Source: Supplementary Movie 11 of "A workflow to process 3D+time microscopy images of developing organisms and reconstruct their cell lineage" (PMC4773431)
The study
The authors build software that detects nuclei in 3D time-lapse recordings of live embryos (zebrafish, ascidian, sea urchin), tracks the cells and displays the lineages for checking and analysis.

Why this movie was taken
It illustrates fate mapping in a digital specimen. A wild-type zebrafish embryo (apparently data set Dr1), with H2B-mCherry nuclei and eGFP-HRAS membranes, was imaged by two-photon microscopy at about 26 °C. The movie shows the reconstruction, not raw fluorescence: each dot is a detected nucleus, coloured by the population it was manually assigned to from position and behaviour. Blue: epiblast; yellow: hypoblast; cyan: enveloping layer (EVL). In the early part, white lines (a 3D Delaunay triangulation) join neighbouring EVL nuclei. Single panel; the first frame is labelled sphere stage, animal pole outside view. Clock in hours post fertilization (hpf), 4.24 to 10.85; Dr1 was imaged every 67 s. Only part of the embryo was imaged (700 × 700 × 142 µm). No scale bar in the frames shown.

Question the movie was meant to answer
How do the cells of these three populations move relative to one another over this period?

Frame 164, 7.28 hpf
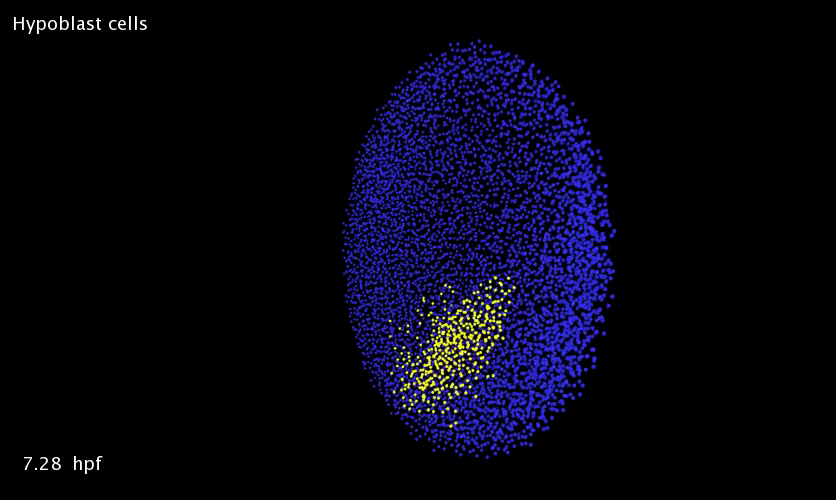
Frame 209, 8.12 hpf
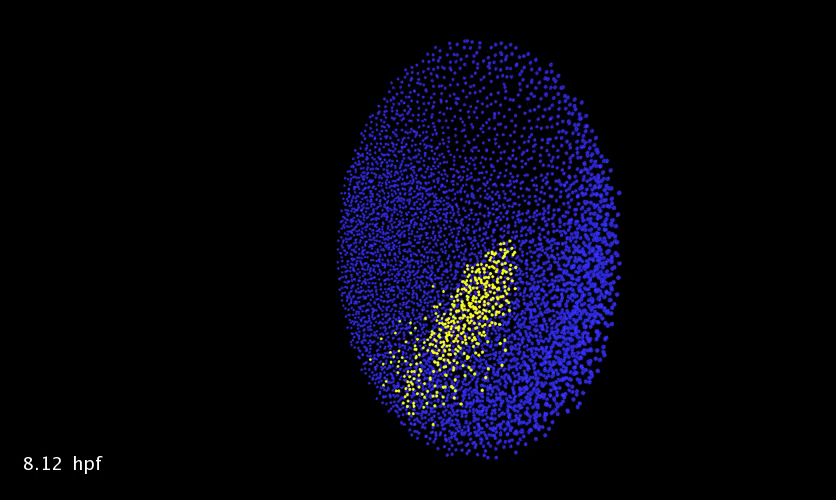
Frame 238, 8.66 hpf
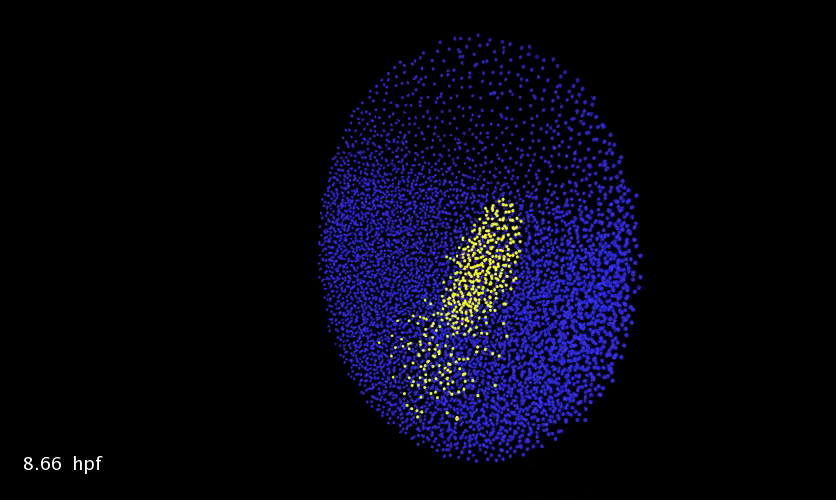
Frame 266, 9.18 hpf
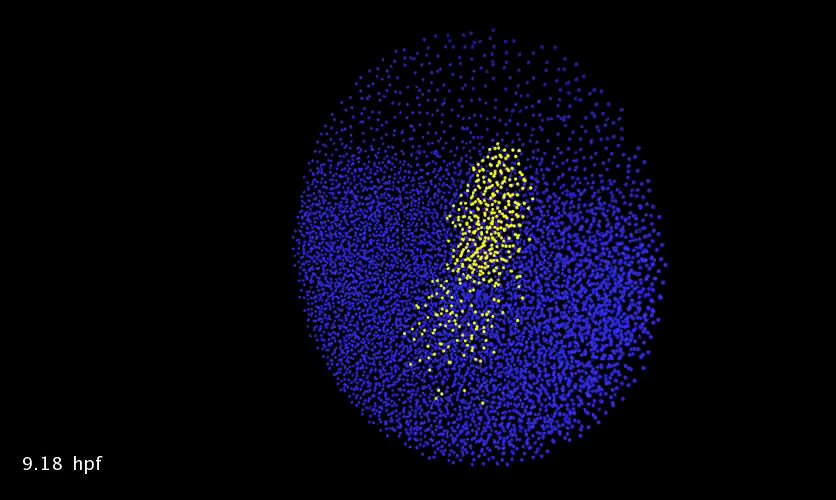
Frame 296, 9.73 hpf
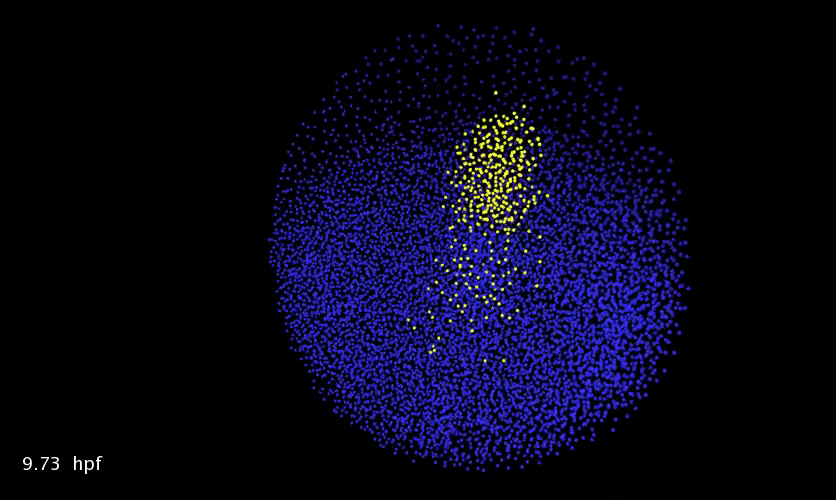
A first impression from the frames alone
Axial epiblast switches from standing still or opposing the hypoblast to travelling forward with it. Seen (tracked in the notes): up to about 8.1 hpf the epiblast around the hypoblast is nearly still or moves against it. From about 8.1-8.7 hpf a narrow midline band starts forward, and by 9.7 hpf it keeps pace with the hypoblast while the flanks lag or reverse. The shear between midline and flanks argues against simple drift. Known: opposed ectoderm and mesendoderm flows, and drag by the prechordal plate on neural ectoderm. Inference: the unusual part is the delay. The layers slide past each other for over an hour before they appear to couple, so adhesion or friction may be switched on, or may need a sufficiently fast or compact plate. The alternative is that unassigned notochord precursors enter the band and no coupling change occurs.

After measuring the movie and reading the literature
Midline cells start moving forward behind head mesoderm
In one zebrafish embryo, blue-labelled midline cells gain forward speed from about 8 to 8.7 hours, but their apparent change from backward to forward is mostly motion of the whole field, those over the leading mesoderm do not catch up until it slows, and it is untested which tissue layer they belong to.

What could not be tested comes first: the movie gives no depth per nucleus, so whether the forward-moving blue cells are epiblast or deep mesoderm, and whether any coupling changes, stays open.

As the zebrafish axis forms, prechordal plate cells crawl beneath the future brain. The first reader saw blue 'epiblast' nuclei stand still or oppose them until about 8.1 hpf, then travel with them, and proposed friction switched on late.

The raw sign change is there. But the whole field changes direction: flanks go from -0.45 to +0.73 px/frame, and the movie's camera starts to turn at about frame 205, the claimed onset. Relative to a linear flank model, blue cells over the plate are backward in 0 of 14 windows and those behind it in 0 of 13, including 0 of 6 before 8.1 hpf at each place. Using a plainer flank average, cells ahead of the plate do look slightly backward at 8.1-8.5 hpf.

A forward gain remains. Over the plate, blue speed is 0.02-0.12 in most windows before 8.2 hpf and 0.20-0.40 after 8.4; a step at 8.41 hpf fits slightly better than a line, so an onset cannot be excluded. The share of plate speed is at most 0.21 until 8.97 hpf and reaches 0.31-0.60 later, mainly because the plate slows. Behind the plate, blue cells reach 0.85-1.20 of plate speed from 9.53 hpf, but only 0.65-0.74 of the yellow tail cells at their own level. Movie 4, the same embryo in 3D speed colour, also shows the axial stripe quickening from about 8.3-8.6 hpf.

I infer that the rear band includes unlabelled axial mesoderm: the view is from inside; Fig. 6b leaves the whole midline behind the plate blue; and cell number in the volume, flat until about 8.2 hpf, then climbs. My search for a slow layer beneath the core failed its own positive control.

Inman et al. 2025 (PMC12227548) already report opposed midline neuroectoderm flows and, in their model, a change at about 8.5 hpf to parallel anterior forces, with rear plate and notochord dragging neuroectoderm through E-cadherin. The source paper plots midline/flank shear (Fig. 2d; Movie 4) but I found no analysis of coupling.

Verdict: a real forward gain in one embryo; the reversal is mostly reference-frame motion; cause untested; the phenomenon is known.

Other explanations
A. Interlayer adhesion or friction switched on late (about 15%). For: corrected speed over the plate jumps from 0.02 (8.13) to 0.31 (8.41 hpf), and a step fits slightly better than a line. Against: the ratio to the plate stays at or below 0.21 until 8.97 hpf and then rises mainly as the plate brakes; behind the plate the rise is smooth. Tests needed: depth-split tracks, reduced E-cadherin; neither possible here.

B. Convergent extension of the neural plate alone (about 15%; may also contribute to the best explanation). For: broad lateral gradient of forward motion. Against: nothing here separates it from drag.

C. Pure camera or embryo rotation (about 5%). For: camera turn at about frame 205. Against: midline excess survives the linear flank model in 10 of 14 windows over and 11 of 13 behind the plate; Movie 4 stripe does not depend on the camera.

D. Tracking error or yellow labels lost into blue (small contributor). For: yellow detections fall from 343 to 255. Against: paper reports about 98% linkage sensitivity.

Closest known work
PMC12227548 (Inman et al. 2025, opened). Same: zebrafish midline neuroectoderm has opposed axial flows with vortices at about 8.5 hpf; their model changes at about 8.5 hpf from two opposing to two parallel anterior forces; rear prechordal plate and notochord cells hold long-lasting E-cadherin contacts and drag neuroectoderm forward while front cells slip; cdh1 morphants weaken this. Differs: they separate layers, use several embryos and perturbations; this movie has one embryo and unseparated layers. Left as new: at most the time course of the blue/plate speed ratio, including its rise as the plate brakes.

PMC5635970 (Smutny et al. 2017): tried, not available; known only through its citation in PMC12227548.

PMC7250581, PMC7609436: listings only, not opened.

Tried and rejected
Raw velocity as evidence of reversal: flanks and camera move too. Velocity histograms to split layers: too few tracks. Movie 4 colour mixture to find a slow layer under the core: failed its positive control. Movies 1 and 7 by eye: layers not resolved. My first wording 'gradual, no switch' was withdrawn for the cells over the plate: step 0.066 v line 0.112 v ramp 0.076.

